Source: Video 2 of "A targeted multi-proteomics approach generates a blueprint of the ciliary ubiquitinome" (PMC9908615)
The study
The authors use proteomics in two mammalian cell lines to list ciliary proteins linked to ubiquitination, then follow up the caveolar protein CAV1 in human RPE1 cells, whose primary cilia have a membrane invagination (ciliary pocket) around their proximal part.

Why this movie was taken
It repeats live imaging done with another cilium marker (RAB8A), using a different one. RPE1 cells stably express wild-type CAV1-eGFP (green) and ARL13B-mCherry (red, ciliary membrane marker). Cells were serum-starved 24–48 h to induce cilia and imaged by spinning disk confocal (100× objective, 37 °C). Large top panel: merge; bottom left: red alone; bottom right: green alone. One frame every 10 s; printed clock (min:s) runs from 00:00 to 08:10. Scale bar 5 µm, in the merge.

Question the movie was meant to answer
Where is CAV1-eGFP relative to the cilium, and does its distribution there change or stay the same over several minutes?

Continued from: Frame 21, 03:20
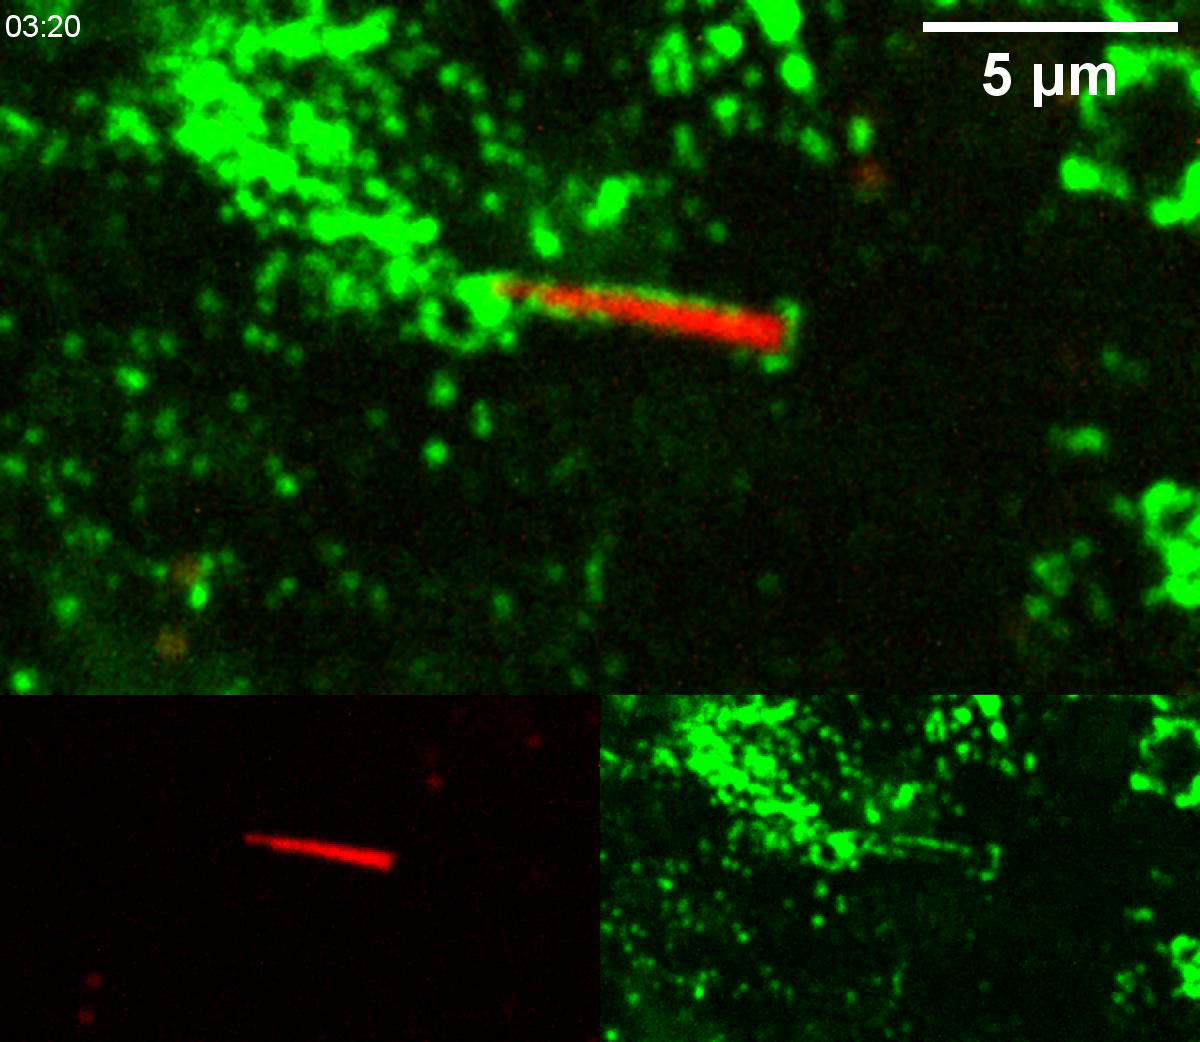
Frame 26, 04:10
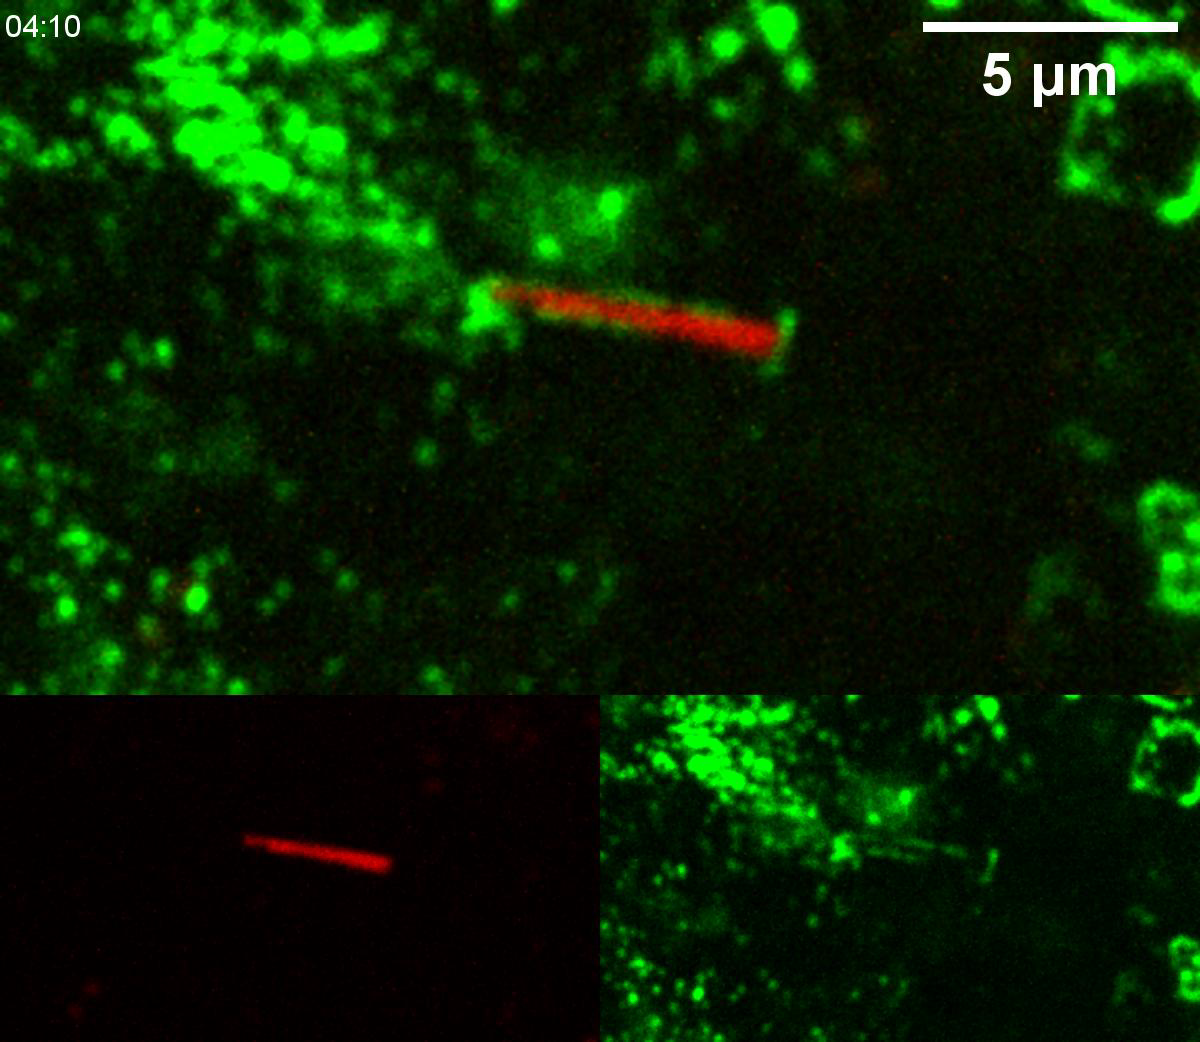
CAV1 keeps its pool at the ciliary base while the adjoining membrane continues to remodel, until a probable focus shift interrupts the view. The CAV1 ring beside the base stays open until 03:40, is partly filled and irregular by 03:50, and shows a smaller, uneven opening at 04:00. ARL13B and most neighbouring puncta stay sharp meanwhile, so a flexible tubule or row of caveolae changing shape is likelier than defocus, though a tilting ring would look similar. The bright cluster next to it stays put.

At 04:10 the ring disappears, ARL13B dims along an unshortened shaft, haze spreads beside the proximal cilium and distant puncta sharpen, so CAV1 has probably not left. As in the earlier shift, a compact basal core remains.

CAV1 now runs as two thin, roughly parallel lines flanking the shaft, with a short bar across its far end. The second line has kept strengthening up to 04:00 while the first held steady, so CAV1 has either been added to that side of the sheath or the sheath has rolled slightly. The shaft bows by only about 0.1 µm at 03:40–03:50 and is nearly straight again by 04:10; the lines stay beside it, as a sheath would.

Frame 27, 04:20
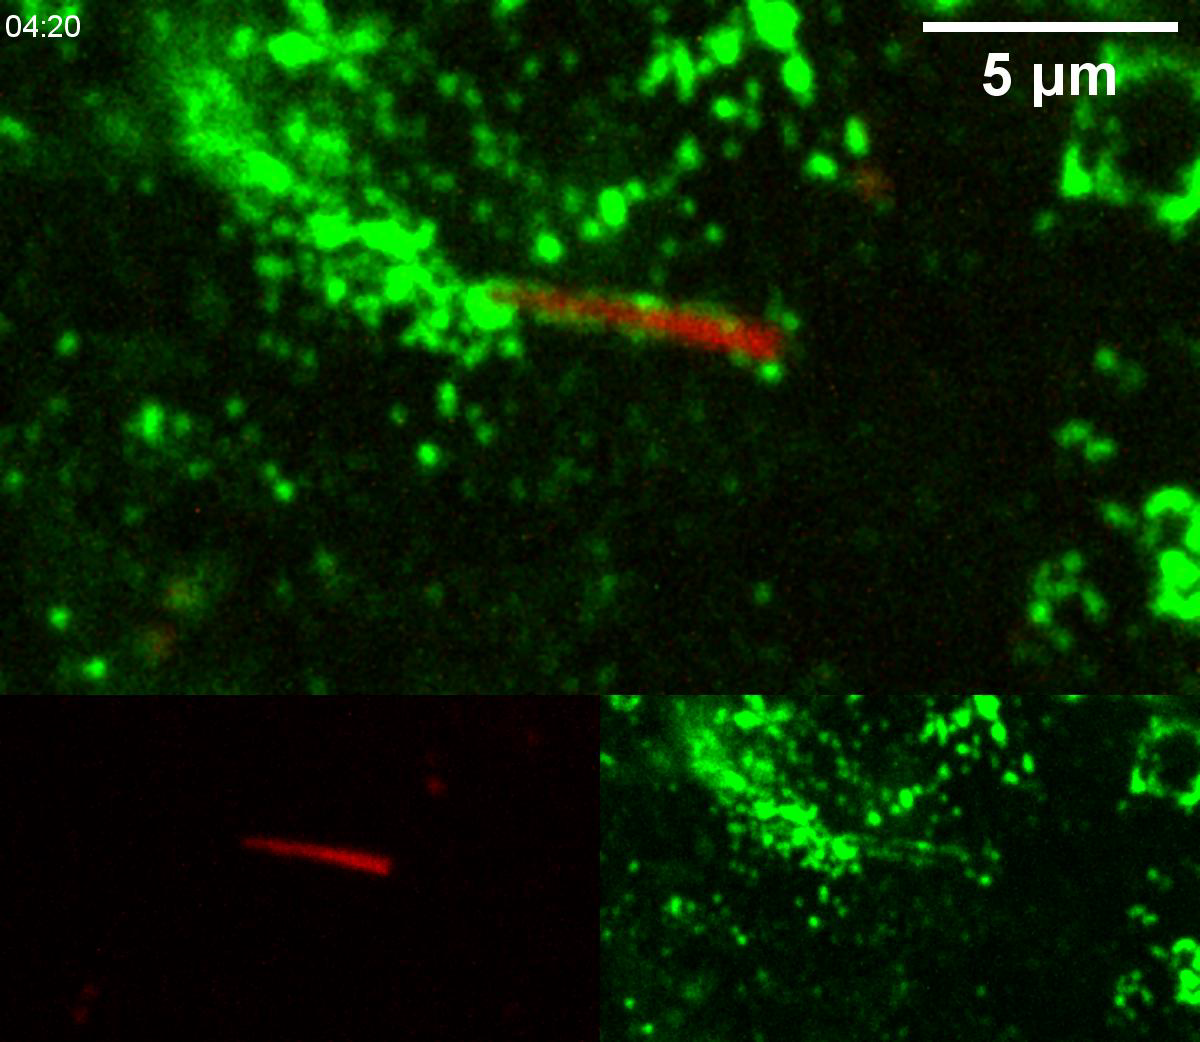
The CAV1 pool at the ciliary base has probably not been replenished in these 10 s. The imaging plane appears to have moved back through it. The basal cluster looks larger and brighter, and the haze beside it sharpens into a dense mesh, but the haze next to the proximal shaft also resolves into separate puncta. At the same time many distant puncta vanish and the far end of the dense CAV1 rows blurs, a change too widespread for vesicle delivery. The earlier open ring does not clearly return, so the joining membranes may have reshaped while out of view.

ARL13B does not brighten along its unshortened shaft as it did at 02:10, so this plane may lie slightly to the other side of the cilium, with the basal CAV1 mesh extending there.

CAV1 still lines the shaft faintly on both edges, but the bar at its far end now appears as two patches flanking it. The sheath there may therefore be patchy rather than a continuous cap.

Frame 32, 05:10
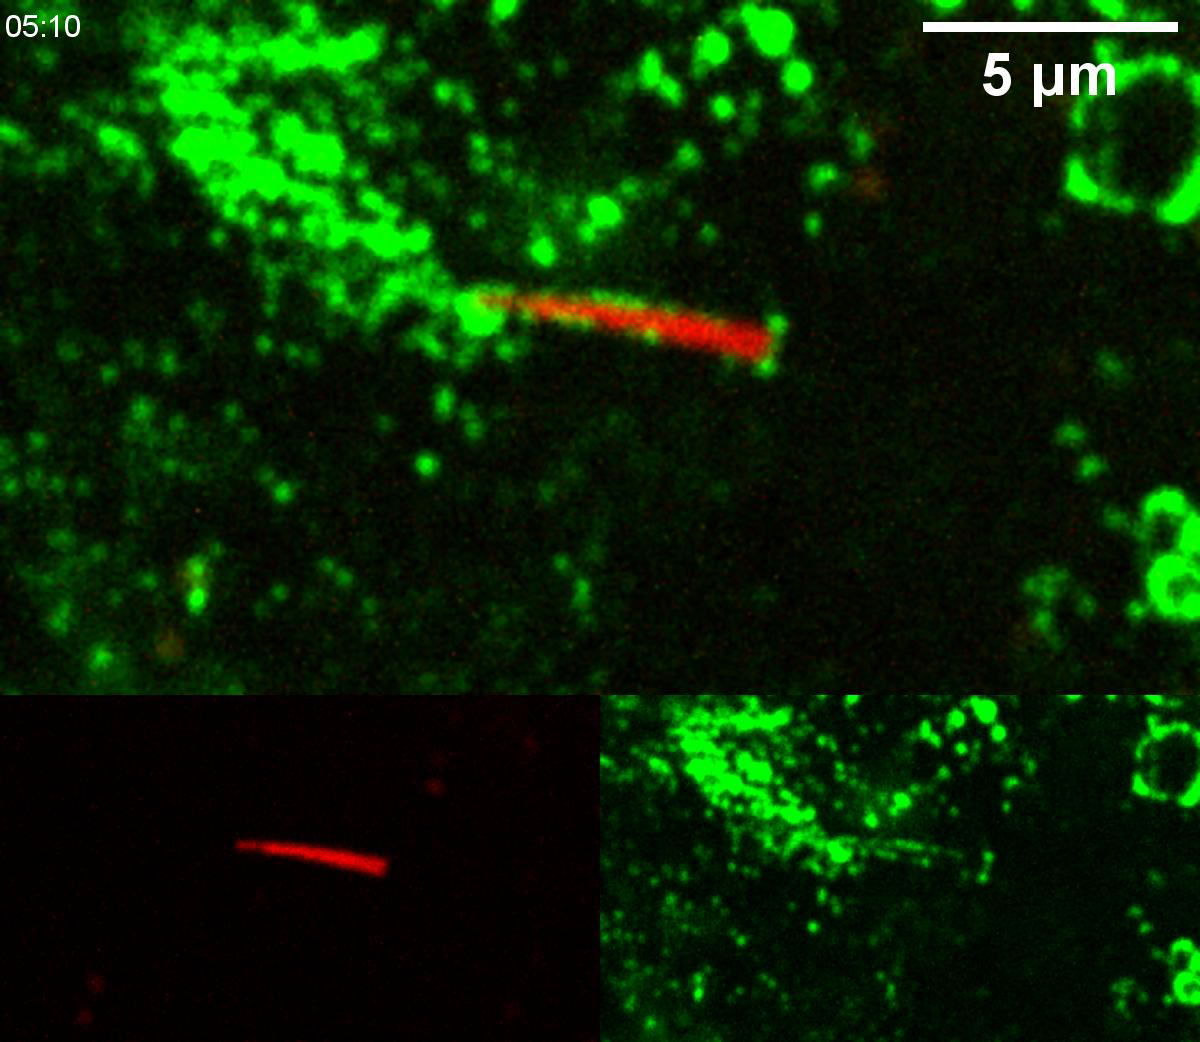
CAV1 keeps its basal pool over these 50 s, but one of its two lines along the cilium shortens. Focus recovers by 04:30, when ARL13B brightens along an unlengthened shaft and the dense CAV1 rows sharpen. The view then stays steady. The brighter CAV1 line, which reached to about 1 µm from the far end until 04:20, withdraws to about 2 µm by 05:00. CAV1 in that outer stretch falls by roughly half, while the nearer part of the line, the ARL13B signal and the far-end patches hold their brightness. Focus or bleaching would not act so locally. CAV1 membrane may have left or slid along the sheath, or that side may have turned out of the plane, since a slight bow appears in the shaft at about the same time. On the opposite edge a CAV1 bead appears about 2.3 µm from the far end at 04:40 and stays.

Beside the base, the compact mesh opens into a thinner network by 04:50 and the basal cluster becomes more compact, while nearby puncta barely move. Gradual reshaping of tubules or caveolar rows is likely. The two far-end patches nearly join again, so their separation at 04:20 may reflect the imaging plane.

About 3 µm from the far end, an elongated CAV1 structure appears only at 04:30, perhaps a fast carrier or a tubule crossing the plane.

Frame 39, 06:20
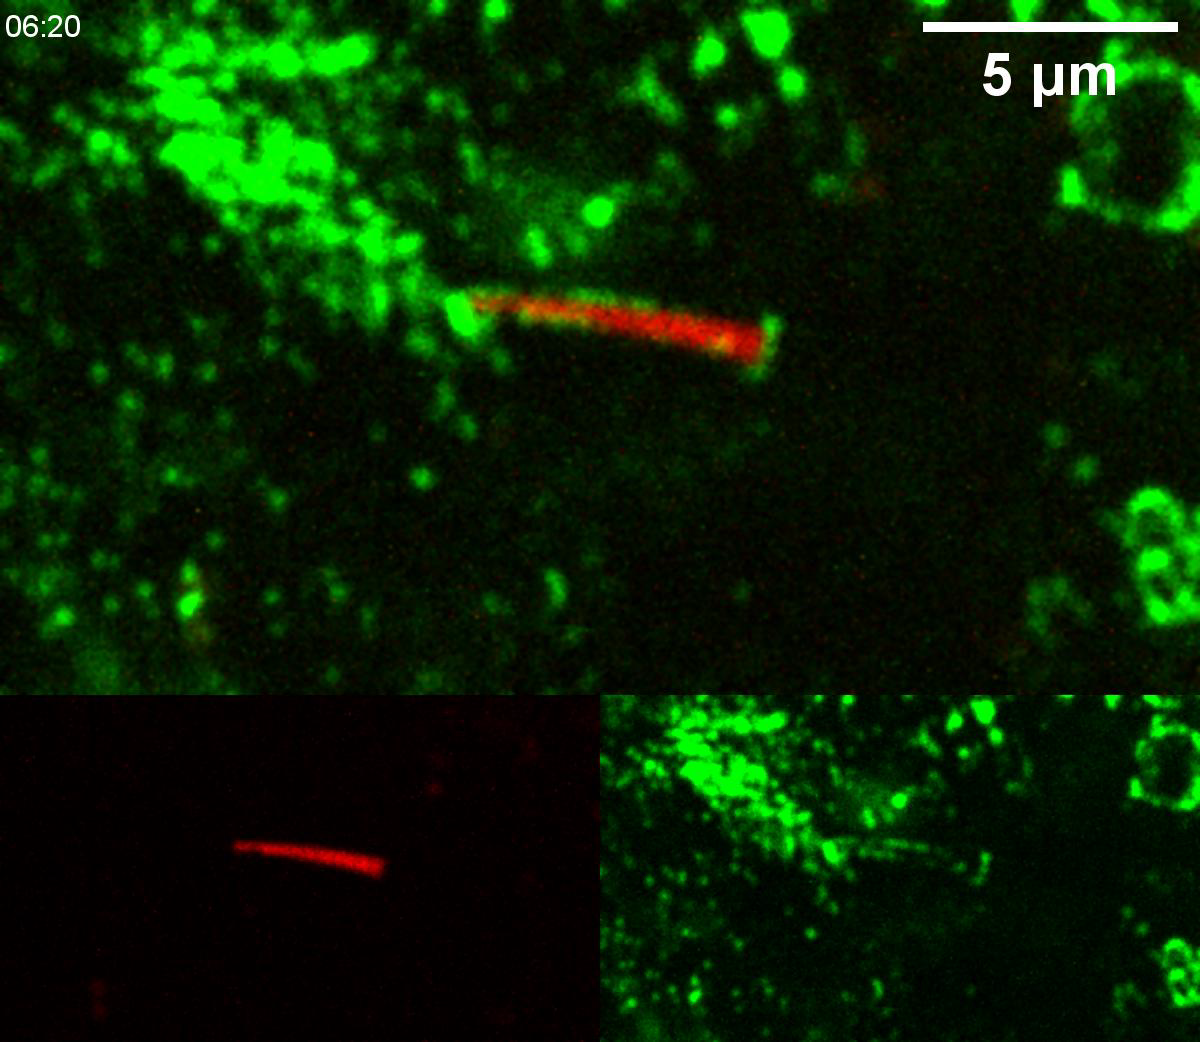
CAV1 stays at the ciliary base for another 70 s, while its pattern along the shaft keeps changing in detail. Part of what is seen is probably focus: at 05:30 haze returns beside the proximal shaft as the mesh and several puncta soften together. The haze persists, but the mesh then changes gradually, its open network giving way to short, crowded strands by 06:00–06:20. The basal cluster narrows from a rounded patch to a slanted wedge, a form seen before, so the same pool is probably tilting or being reshaped rather than emptied. The base and its nearby puncta shift together slightly, as slow drift of the cell would produce.

The shortened CAV1 line does not grow back and now ends about 2.2 µm from the far end. On the opposite edge the bead fades by 06:20. At 06:20 a new CAV1 spot appears abruptly about 1 µm from the far end, overlapping the ARL13B shaft, with no general focus change in that frame. A carrier docking there or a patch of sheath rolling into view could both do this; its arrival was not caught between frames.

The two far-end patches now join into a nearly continuous bar just beyond the ARL13B signal. The bar could cap a sheath, with its gaps perhaps set by the imaging plane. ARL13B keeps its length and gentle bow of about 0.15 µm, so the cilium itself is stable while its CAV1 membranes remain mobile.

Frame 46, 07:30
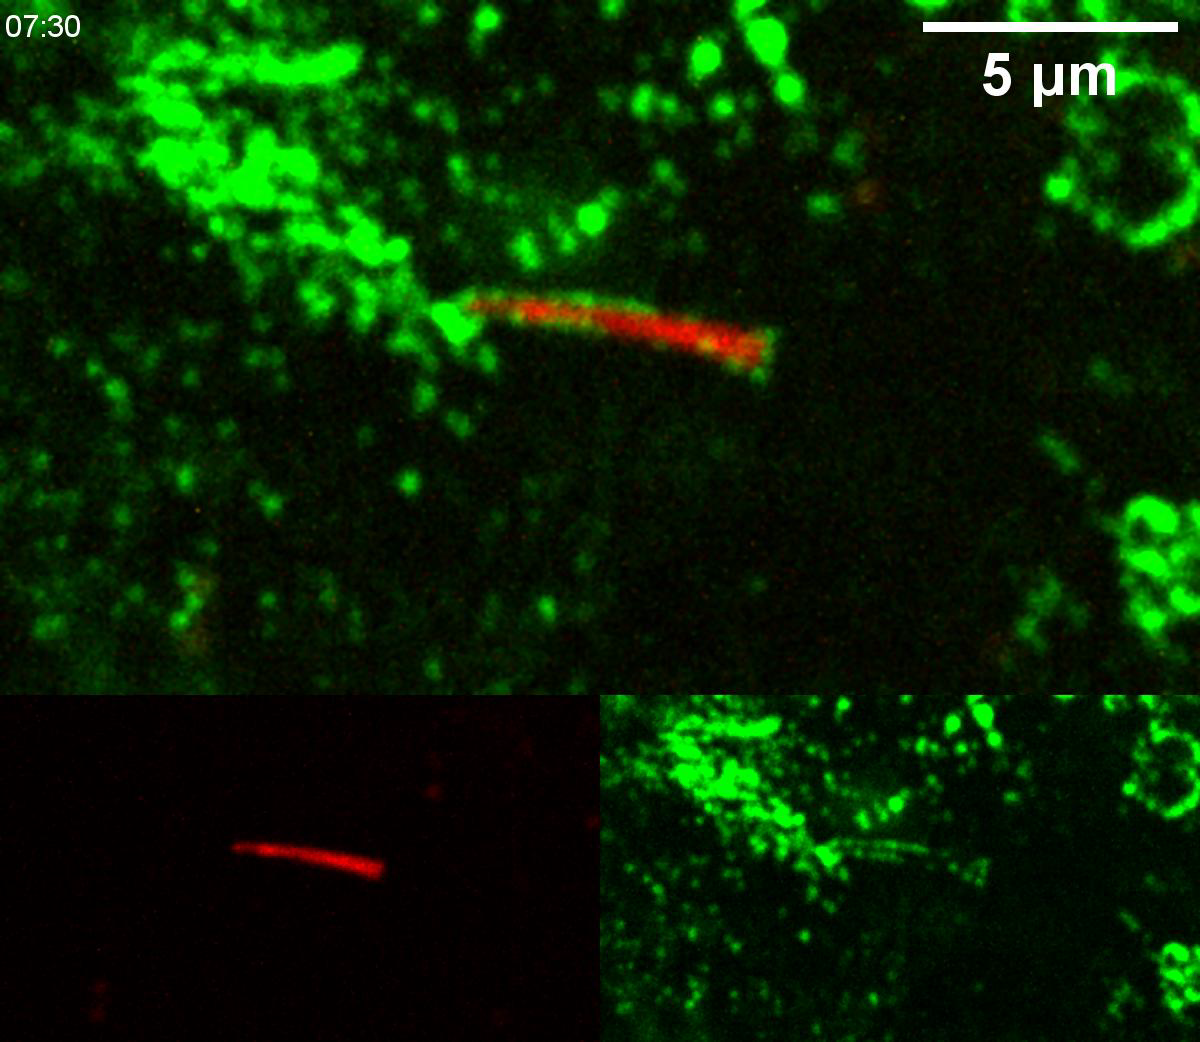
CAV1 keeps its pool at the ciliary base for another 70 s, though a small shift of plane at 06:40 complicates its outline. At that frame the basal cluster broadens at once from a slanted wedge into a triangle, and strands and puncta around it sharpen, so the widening is probably mostly focus. The cluster then becomes smaller again by 07:10 but keeps its triangular form to 07:30. One corner meets a thin CAV1 strand leading to the dense rows, as crowded strands beside it separate into puncta with gaps between them. The rows blur briefly around 07:00. Some reshaping of tubules or caveolar rows remains likely, as the new outline outlasts both shifts. The base and nearby puncta drift together by about 0.2 µm.

CAV1 forms two clear lines flanking the proximal part of the shaft, the longer one covering about 60% of it, with ARL13B between them, as a pocket sheath would look in section. The spot that arrived at 06:20 stays about 1 µm from the far end, overlapping the shaft. The far-end bar dims and becomes a small group of patches, some also overlapping ARL13B, while the lines keep their brightness. CAV1 may therefore be spreading from the bar along the last micrometre, or the cap may be tilting through the plane. ARL13B shows no change in ciliary length.

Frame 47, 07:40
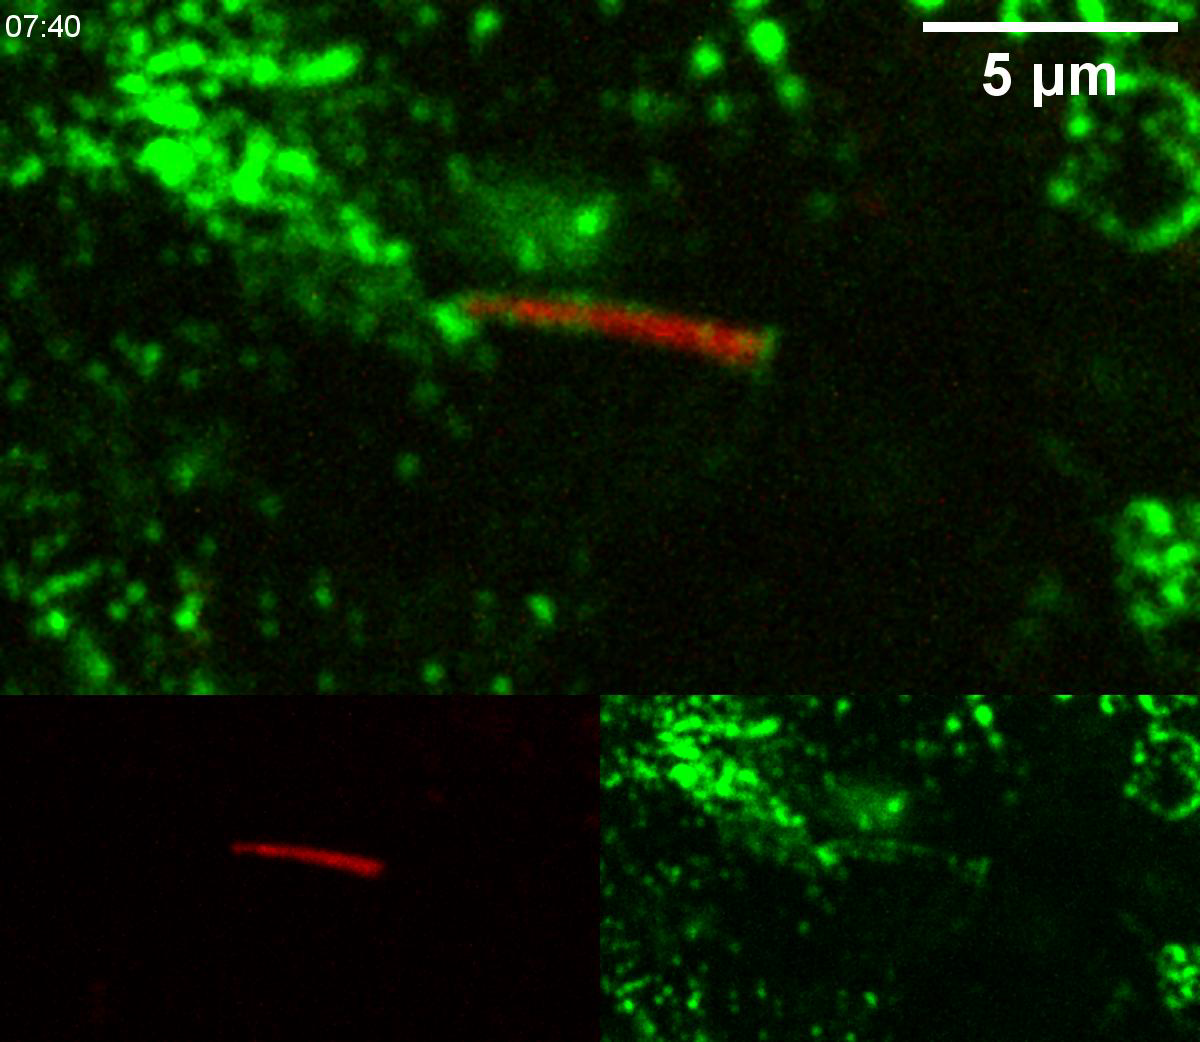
The CAV1 pool has probably not dispersed from the ciliary base in these 10 s; the imaging plane seems to have slipped away from it for the third marked time, after 01:40–01:50 and 04:10. The strands between the base and the dense CAV1 rows blur into haze, and haze also fills the area beside the proximal shaft. Meanwhile, ARL13B dims along a shaft of unchanged length, and puncta and short rods far from the cilium sharpen. Membrane traffic would be unlikely to change so many separate sites at once.

A compact CAV1 core again remains against the base, smaller and dimmer than the triangle but in the same place. Its repeated survival through these shifts suggests that the core spans more depth than the joining strands, or lies closer to the cilium's own level. The two CAV1 lines along the shaft fade but remain partly traceable, as does a patch at the far end, so the probable sheath persists too. Small exchanges of CAV1 cannot be judged across this change of plane.

